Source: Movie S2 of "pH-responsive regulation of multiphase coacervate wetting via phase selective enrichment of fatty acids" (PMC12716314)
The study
The authors make cell-free droplets from charged polymers as models of biomolecular condensates. Two coacervate phases are combined, one of DEAE-dextran with polyacrylic acid (DEAE/PAA) and one of PDDA with polyacrylic acid (PDDA/PAA). They add fatty acids, change the pH and test how the two phases interact.

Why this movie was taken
It tests oleic acid (2.5 mM), alongside similar experiments with linolenic acid. Left panel: brightfield, oleic acid condition at pH 10. Right panel: a separate recording, brightfield merged with fluorescence, while the pH drops as atmospheric CO2 dissolves in the sample. Red is Nile red, marking the oleic acid-containing DEAE/PAA phase; green is pyranine, a pH-sensitive dye taken up by the PDDA/PAA phase. The left panel has no colour to tell the phases apart. The labels 20 X and 100 X are playback speeds relative to real time, not magnifications. No clock or scale bar is visible in the frames supplied; frame interval is not stated.

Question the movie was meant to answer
Does the arrangement of the two phases relative to each other change in each pH condition, and if so, how and how fast?

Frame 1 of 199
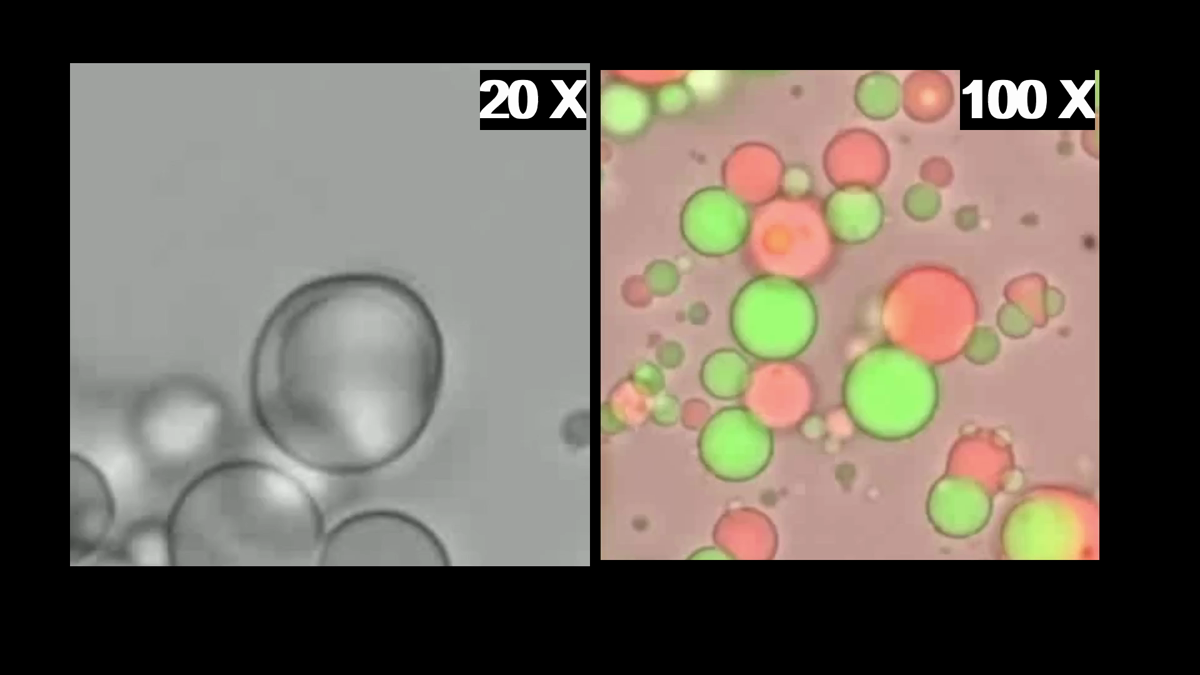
These are cell-free condensate models: polyacrylic acid pairs with DEAE-dextran in one liquid phase and with PDDA in the other, and the two stay immiscible. How they sit together depends on the balance of three interfacial tensions: each phase against the surrounding dilute solution, and the phases against each other. Drops may separate, share a contact face, or one may engulf the other. pH can shift that balance because PDDA's quaternary amines stay charged, whereas many DEAE amines lose charge in alkali. Oleic acid gains carboxylate charge there and becomes more surface-active; as CO2 acidifies the sample, it should reprotonate. The experiment asks whether this rearranges the phases.

In the pH 10 recording, the large drop already appears nested: a second curved boundary lies off-centre inside its rim, leaving a crescent of outer phase, and its outline is slightly out of round, perhaps because the inner drop presses on it. Brightfield cannot say which phase is outside.

In the acidifying sample, most Nile red-marked DEAE/PAA drops adjoin pyranine-marked PDDA/PAA drops as nearly round partners with narrow contacts, suggesting weak partial wetting. A few overlap, including a large pair at the field's edge, but projection could mimic engulfment. One frame cannot show whether either arrangement is at equilibrium.

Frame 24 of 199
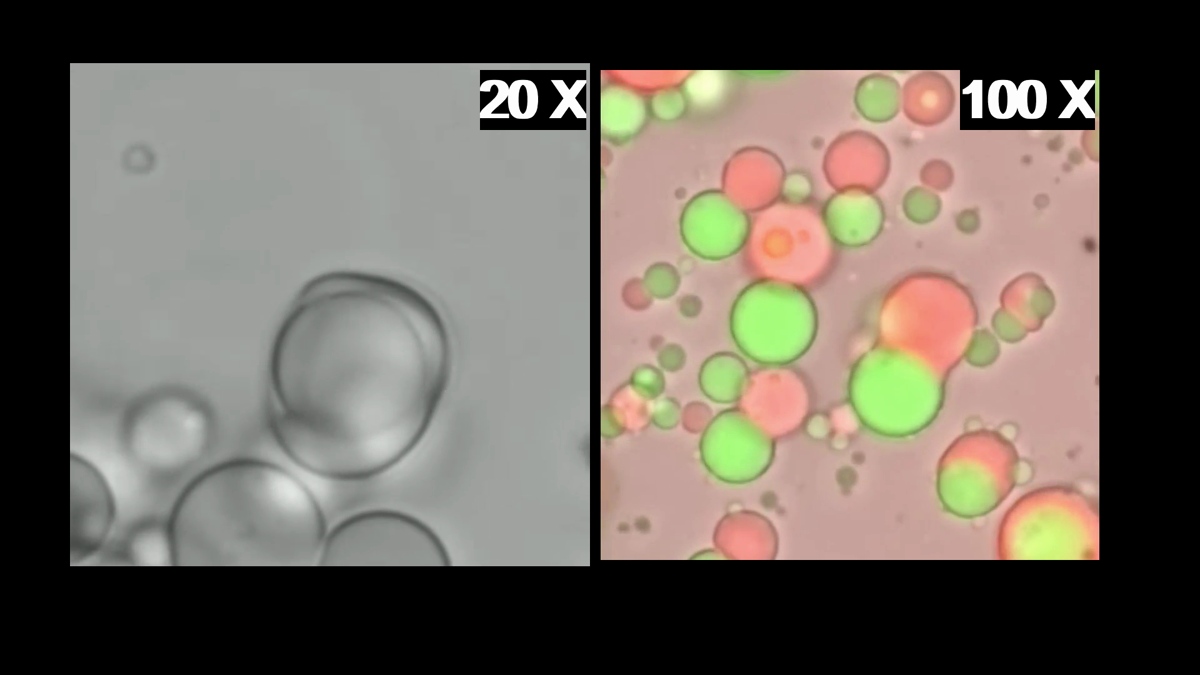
The two samples rearrange in opposite directions. At pH 10, the outer phase is retracting from the inner drop. The crescent on one flank thins until the inner drop's edge meets the outline, leaving a notch where the outer phase bulges as a cap. This looks like a new three-phase contact line, so the nested state was not at equilibrium. Rotation could also move the crescent, but would not readily explain the notch.

In the acidifying sample, Nile red-marked DEAE/PAA is spreading over PDDA/PAA. One pair collapses from a snowman into a compact oval, the largest central pair broadens its contact last, and the pair at the field's edge gains a DEAE/PAA rim around its pyranine-marked core. Several other pairs barely change, so the response is uneven. Oleate protonation and DEAE recharging probably lower the tension between the phases, though no tension is measured. Equal movie time represents five times more real time here, so pH 10 retraction is not necessarily slower.

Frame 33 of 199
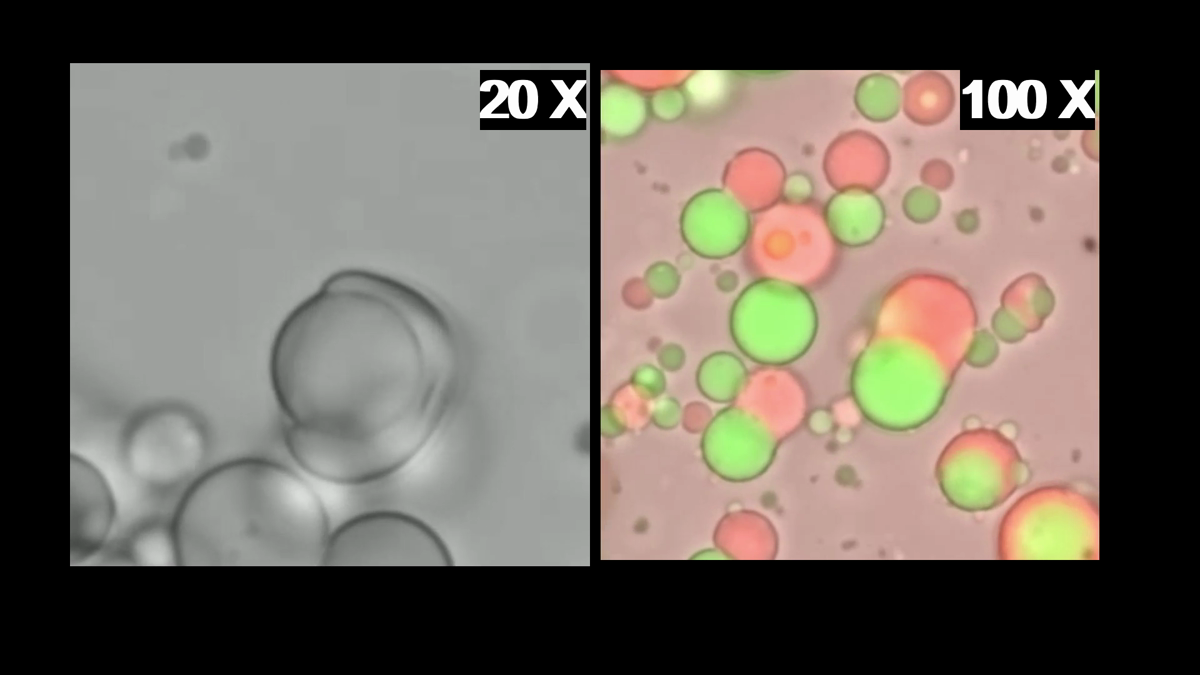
At pH 10 the outer phase keeps dewetting the inner drop. The bare patch now lies between two clear notches, one on each side of the exposed flank. They are probably two cuts through a single three-phase contact line, which weakens the rotation explanation further. The notches sharpen steadily, and the rim of the outer phase rounds up as it withdraws, while the inner drop stays nearly circular. Exposing inner phase to the dilute solution therefore seems to cost less than keeping it coated. The gradual pace suggests that viscous flow limits the retraction.

In the acidifying sample, wetting goes the other way. The largest central pair draws together, with PDDA/PAA sinking into its Nile red-marked partner across a wider contact. The compact oval pair rounds up as DEAE/PAA extends along the flanks of its pyranine-marked core. Projection still hides whether either wrap is complete. In the chain, the lower pair starts to respond: its waist fills in gradually as DEAE/PAA and PDDA/PAA broaden their contact. The upper chain contacts change little, perhaps because several contacts constrain those drops or acidification is uneven.

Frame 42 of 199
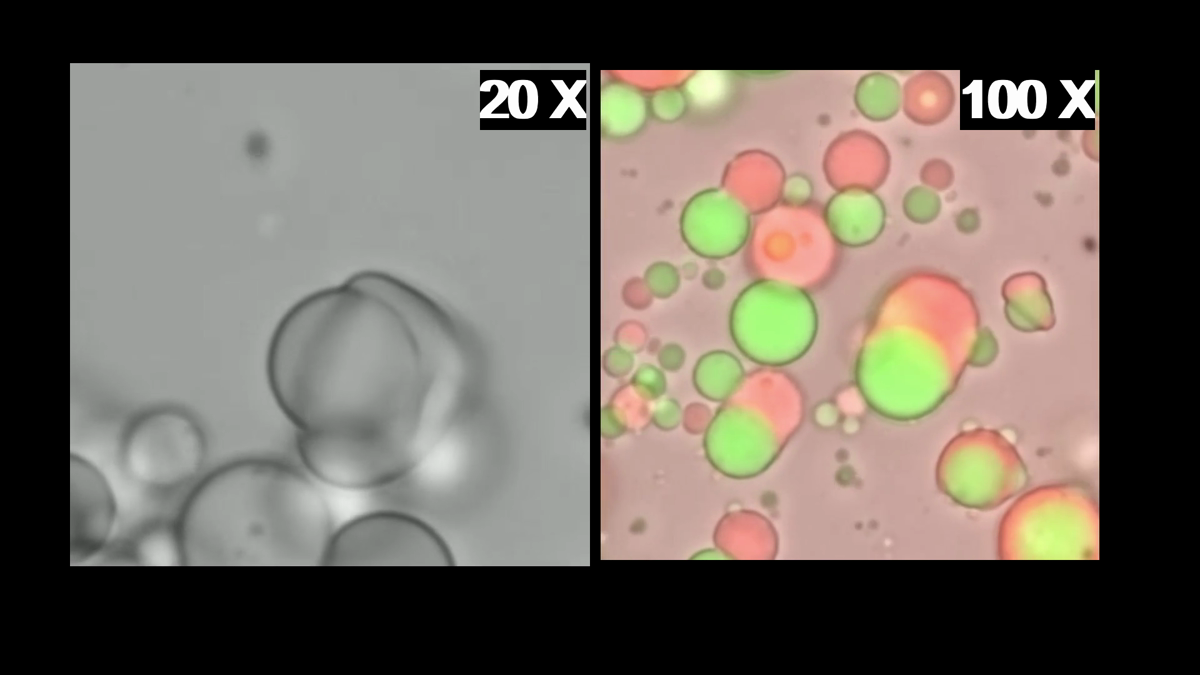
At pH 10 the outer phase continues to peel off the inner drop. Both notches advance around the flank, and a diffuse dark band now crosses the inner drop's face from the upper notch. The band is probably the receding contact line seen out of focus, which would support one continuous line bounding the bare patch. The outer phase is gathering toward the far side, but the two phases still share a broad interface, so this is dewetting rather than separation.

In the acidifying sample, spreading reaches more drops. The largest central pair keeps compacting as PDDA/PAA sinks deeper into DEAE/PAA. The lower pair of the chain carries on broadening its contact and becomes a smooth-sided capsule, so its other contacts do not prevent the change. A small cluster abruptly pulls in its PDDA/PAA neighbour within a frame or two, leaving Nile red-marked lobes on either side of a pyranine-marked middle; fusion between like phases probably contributed. Upper chain contacts remain narrow, so local acidification or contact geometry probably still sets when each drop responds.

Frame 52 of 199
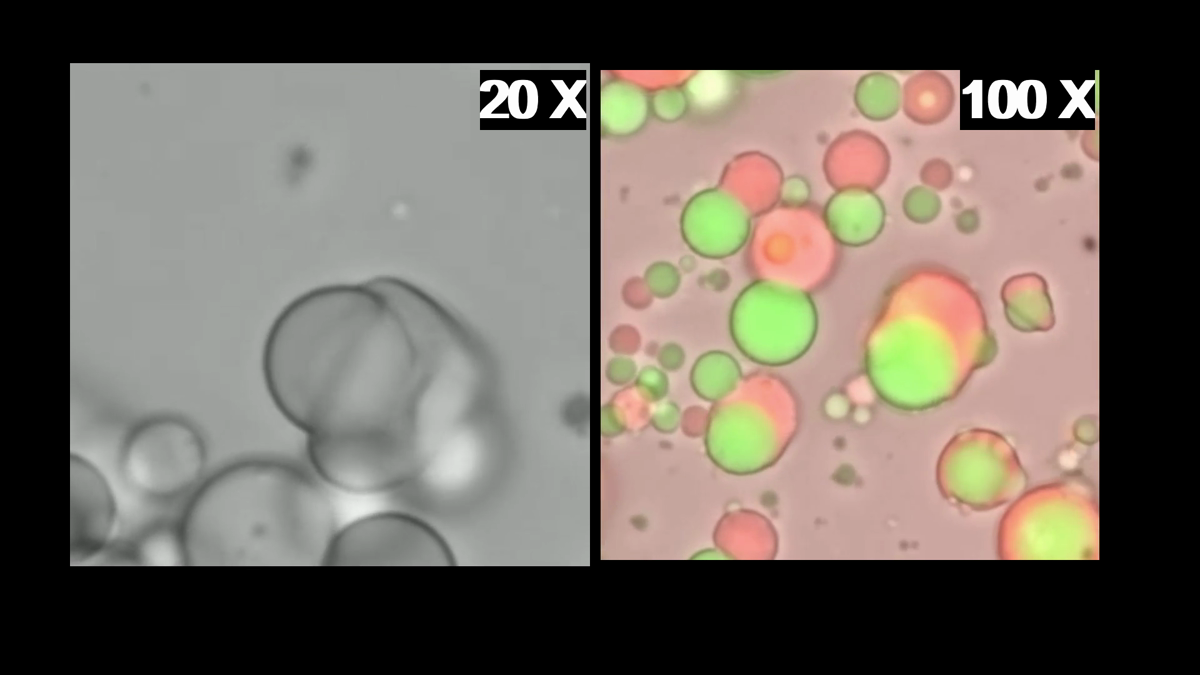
At pH 10 the outer phase keeps retracting, but unevenly around the inner drop. The upper notch travels well along the flank while the lower one shifts only a little. The dark band moves across the inner drop's face with the upper notch, supporting its reading as the receding contact line. Crowding by neighbouring drops may hinder flow on the lower side. The displaced outer phase bulges at the far side, where the inner drop's edge is still visible through it, so the phases remain attached.

In the acidifying sample, the largest central pair compacts further. PDDA/PAA is drawn into its Nile red-marked partner, DEAE/PAA extends down its flank, and the small pyranine-marked drop on that flank is drawn closer and partly covered. The lower chain pair also shortens towards an oval. Upper chain contacts only begin to widen, and the small three-lobed cluster barely changes. Pyranine stays bright in responding and slow drops alike, but this says little about pH: its pKa is near 7.3 and its useful range ends at about pH 9 (PMC9032885), so it could be near its plateau here. Local pH, contact geometry and viscosity all remain possible causes of the uneven response.

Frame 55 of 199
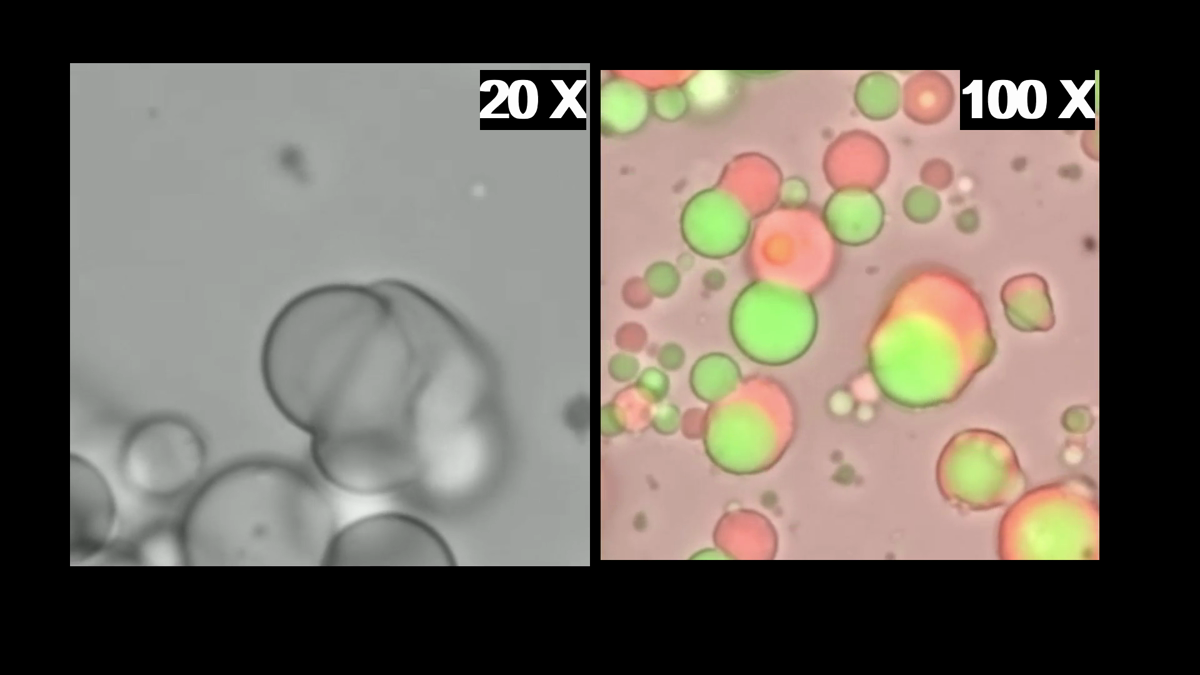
Both rearrangements continue in the same directions, but only slightly over this short interval. At pH 10 the outer phase recedes a little further: the upper and lower notches both creep along the inner drop, whose edge is still visible through the gathered outer phase. With no sudden snap or detachment, this fits slow, probably viscosity-limited dewetting. The lower contact line also moves, so any hindrance from neighbouring drops slows it rather than pinning it.

In the acidifying sample, the largest central pair shortens slightly as PDDA/PAA settles deeper against its Nile red-marked partner, and the small pyranine-marked drop on its flank flattens into the shared outline. The lower chain pair also becomes a little rounder as its DEAE/PAA end pulls in. Surface tension is probably reducing exposed area as contact between the phases grows. Upper chain contacts widen a little more but stay waisted, and the three-lobed cluster barely changes, so the response remains uneven, with no new clue to the cause.

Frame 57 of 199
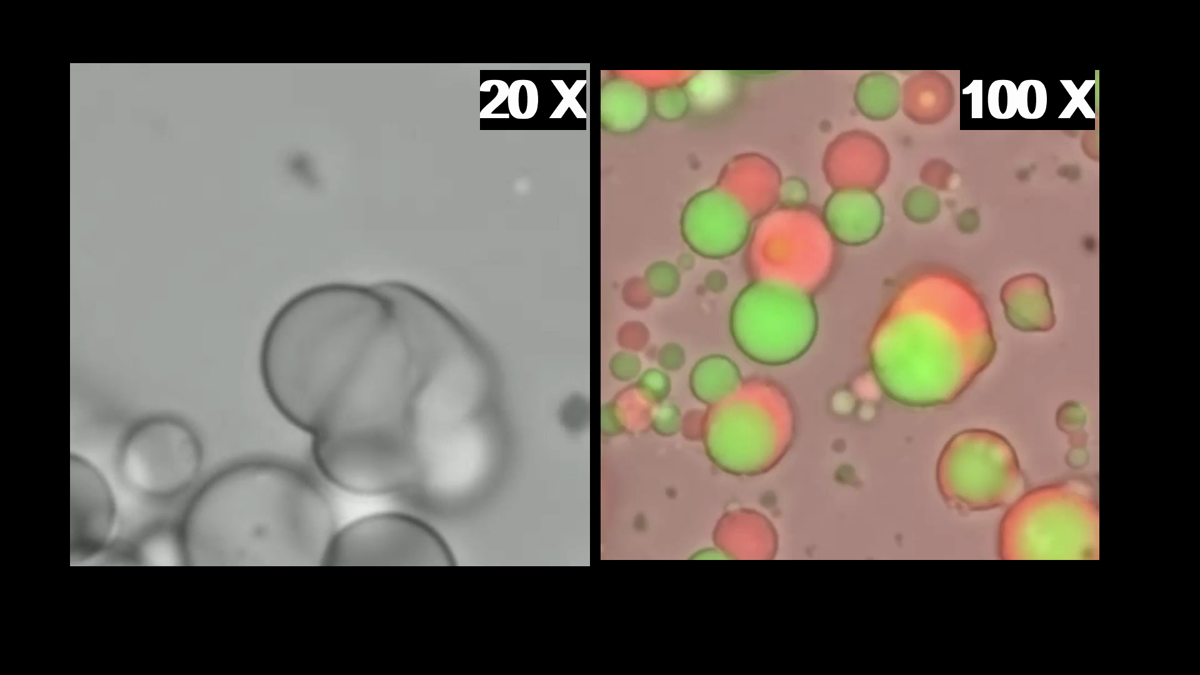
Neither sample changes its arrangement over this short interval; both continue slow relaxation. At pH 10 the contact line and the two notches stay almost in place, and the outer phase remains gathered on the far side of the inner drop. That absence of any jump fits the gradual, probably viscosity-limited dewetting described earlier.

In the acidifying sample, Nile red-marked DEAE/PAA draws slightly closer around PDDA/PAA. The largest central pair becomes a little more compact, with its small flank drop lying flatter in the shared outline, and the lower chain pair rounds marginally. Upper chain contacts are still waisted and lag behind, so the uneven response persists.

The whole field, including the drop-free solution, darkens abruptly in one step; this is probably an exposure or illumination change, so the dimmer pyranine should not be read as a pH drop, nor the deeper Nile red tone as oleic acid uptake.

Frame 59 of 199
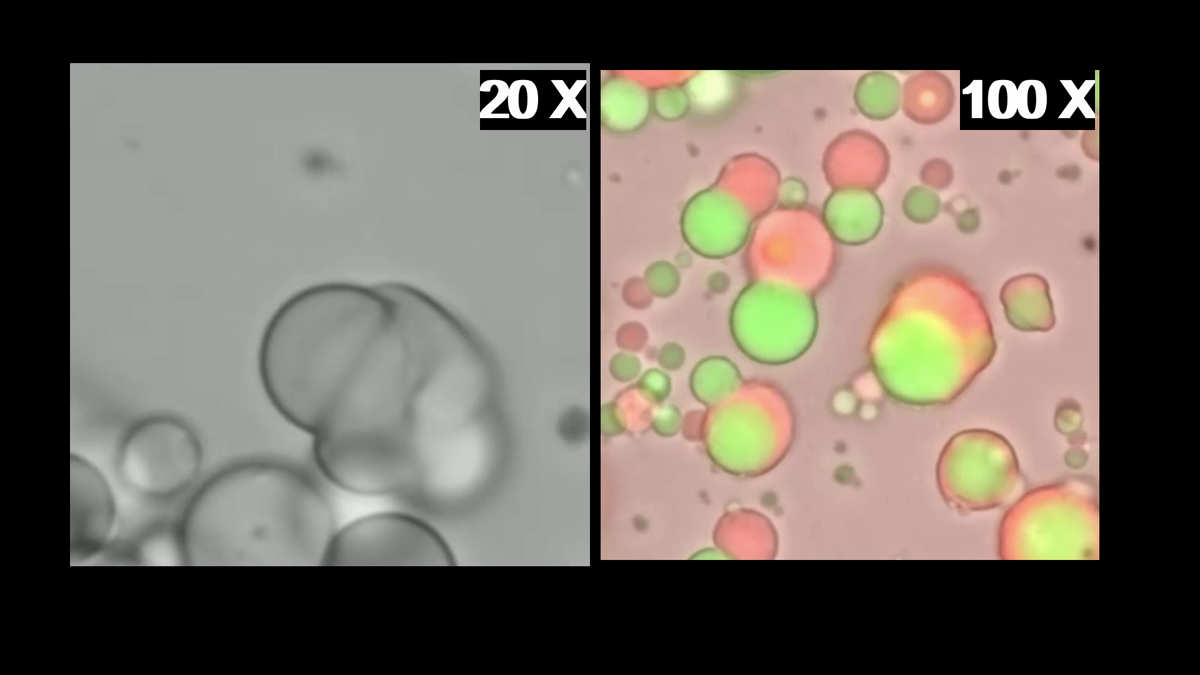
Neither sample visibly changes its arrangement over this short interval. At pH 10 the inner drop stays exposed on one flank, and both notches stay essentially in place while the outer phase remains gathered on the far side. In the acidifying sample, Nile red-marked DEAE/PAA still wraps PDDA/PAA only partly in the largest central pair and the lower chain pair, and the upper chain contacts, though broader than at the start, keep a waist. Such slow progress between one phase and the next fits viscosity-limited flow, though stillness this brief cannot show that either arrangement has reached equilibrium.

Brightness returns across drops and drop-free solution together in one step, which strengthens the earlier reading of the darkening as an exposure or illumination change. The brighter pyranine is therefore not evidence of rising pH, and the paler Nile red tone does not indicate loss of oleic acid from DEAE/PAA. Contact shape remains the safer guide to the wetting response.

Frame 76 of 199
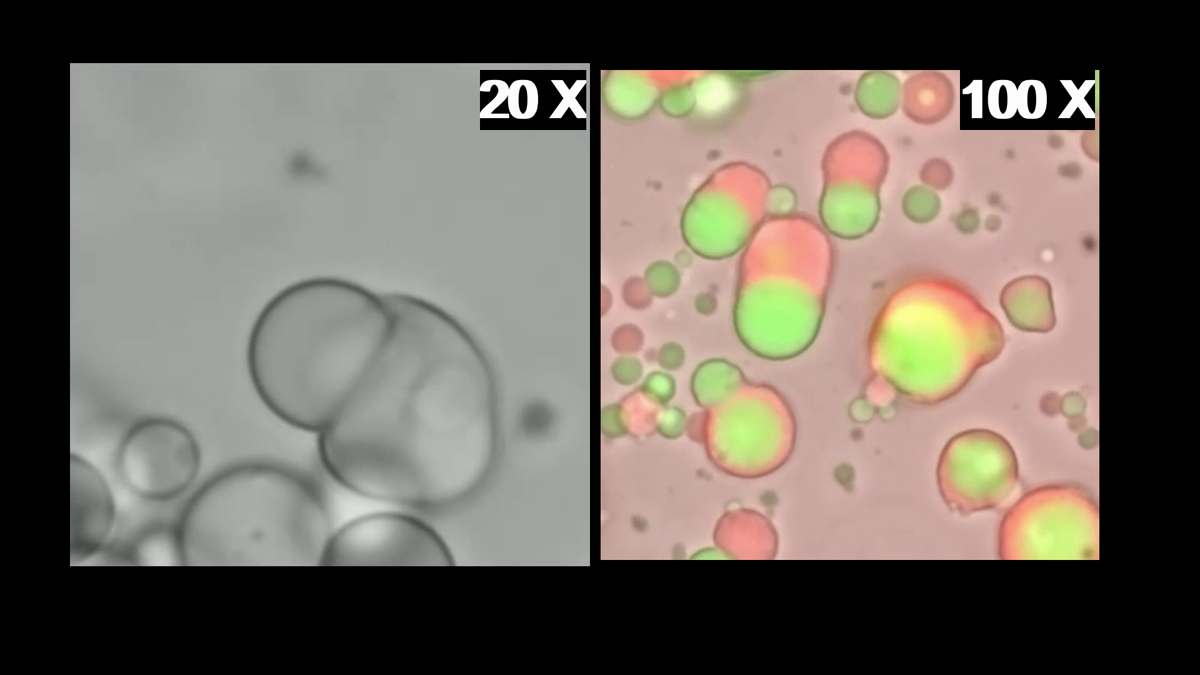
The upper chain, the main holdout in the acidifying sample, now responds. Two of its pairs, the largest and its upper neighbour, broaden the contact between PDDA/PAA and DEAE/PAA side by side, turning pinched snowmen into smooth capsules by about two-thirds of the way through the interval. The third pair lags and still has a slight waist at the end. Their narrow necks were therefore delayed rather than stable, and they fill in gradually, as expected if falling tension between the phases steadily favours more contact. More advanced drops continue toward engulfment: in the lower chain pair, a Nile red-marked rim surrounds most of the pyranine-marked core, while the largest central pair becomes a compact teardrop as its flank drop is drawn out into a point. Some drops still touch narrowly, so the response remains staggered.

At pH 10 the inner drop emerges further. The notches move closer together and the boundary between them sharpens into a nearly straight shared face, so contact is shrinking. The displaced outer phase loses its far-side bulge and rounds up, although some sharpening may reflect movement into focus. The inner drop's hidden edge is no longer clear, making this look more like partial wetting than nesting.

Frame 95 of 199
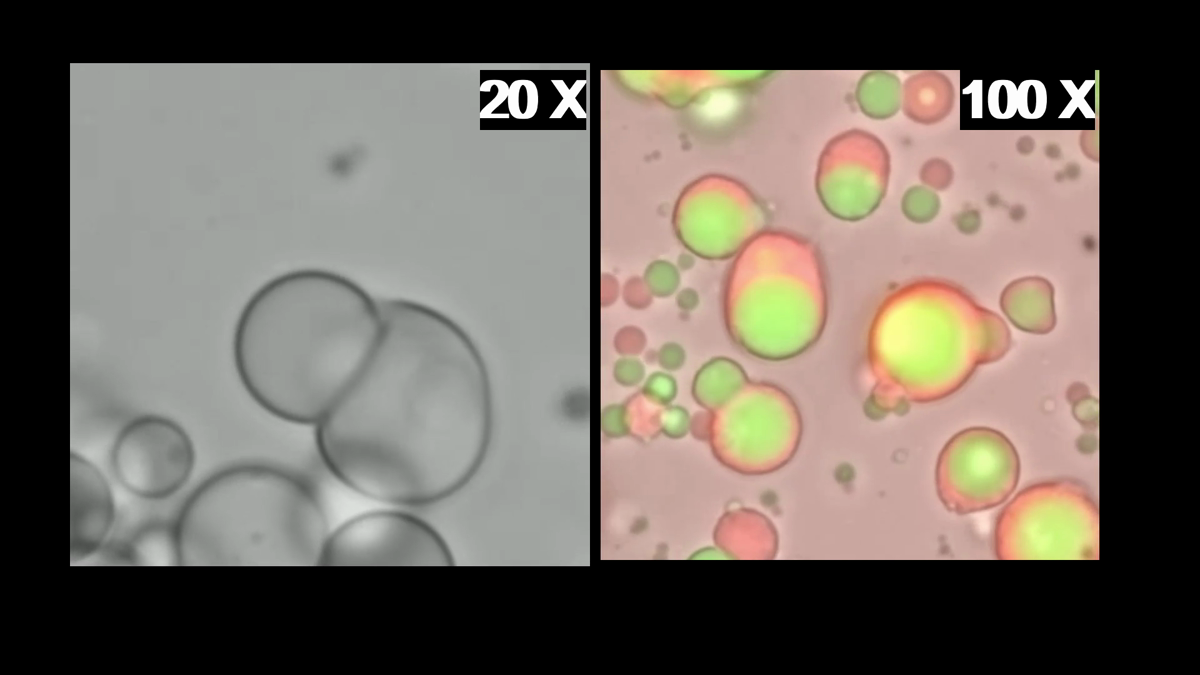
Engulfment now overtakes the upper chain in the acidifying sample. Its upper pair goes from capsule to nearly round as DEAE/PAA thins from a cap to a crescent over the pyranine-marked core. The largest chain pair shortens into an egg, with Nile red-marked DEAE/PAA creeping down both flanks, and the neighbouring pair compacts into an oval. At the field's edge, a pyranine-marked drop sinks steadily into a large DEAE/PAA body until their outlines merge, so this is wetting rather than a sudden fusion. The largest central drop rounds up, the flank drop's point relaxes into a blunt bud, and a small loose cluster on its other side is drawn against it.

Many small drops still touch only narrowly. Since small drops should relax fastest under capillary forces, viscosity alone cannot explain the stagger. Some may not truly be in contact, or a thin film of solution may delay wetting.

At pH 10 the notches draw closer and the shared face shortens by roughly a tenth as both lobes round, so dewetting continues gradually. The phases remain attached: partial wetting has advanced, but separation has not occurred.

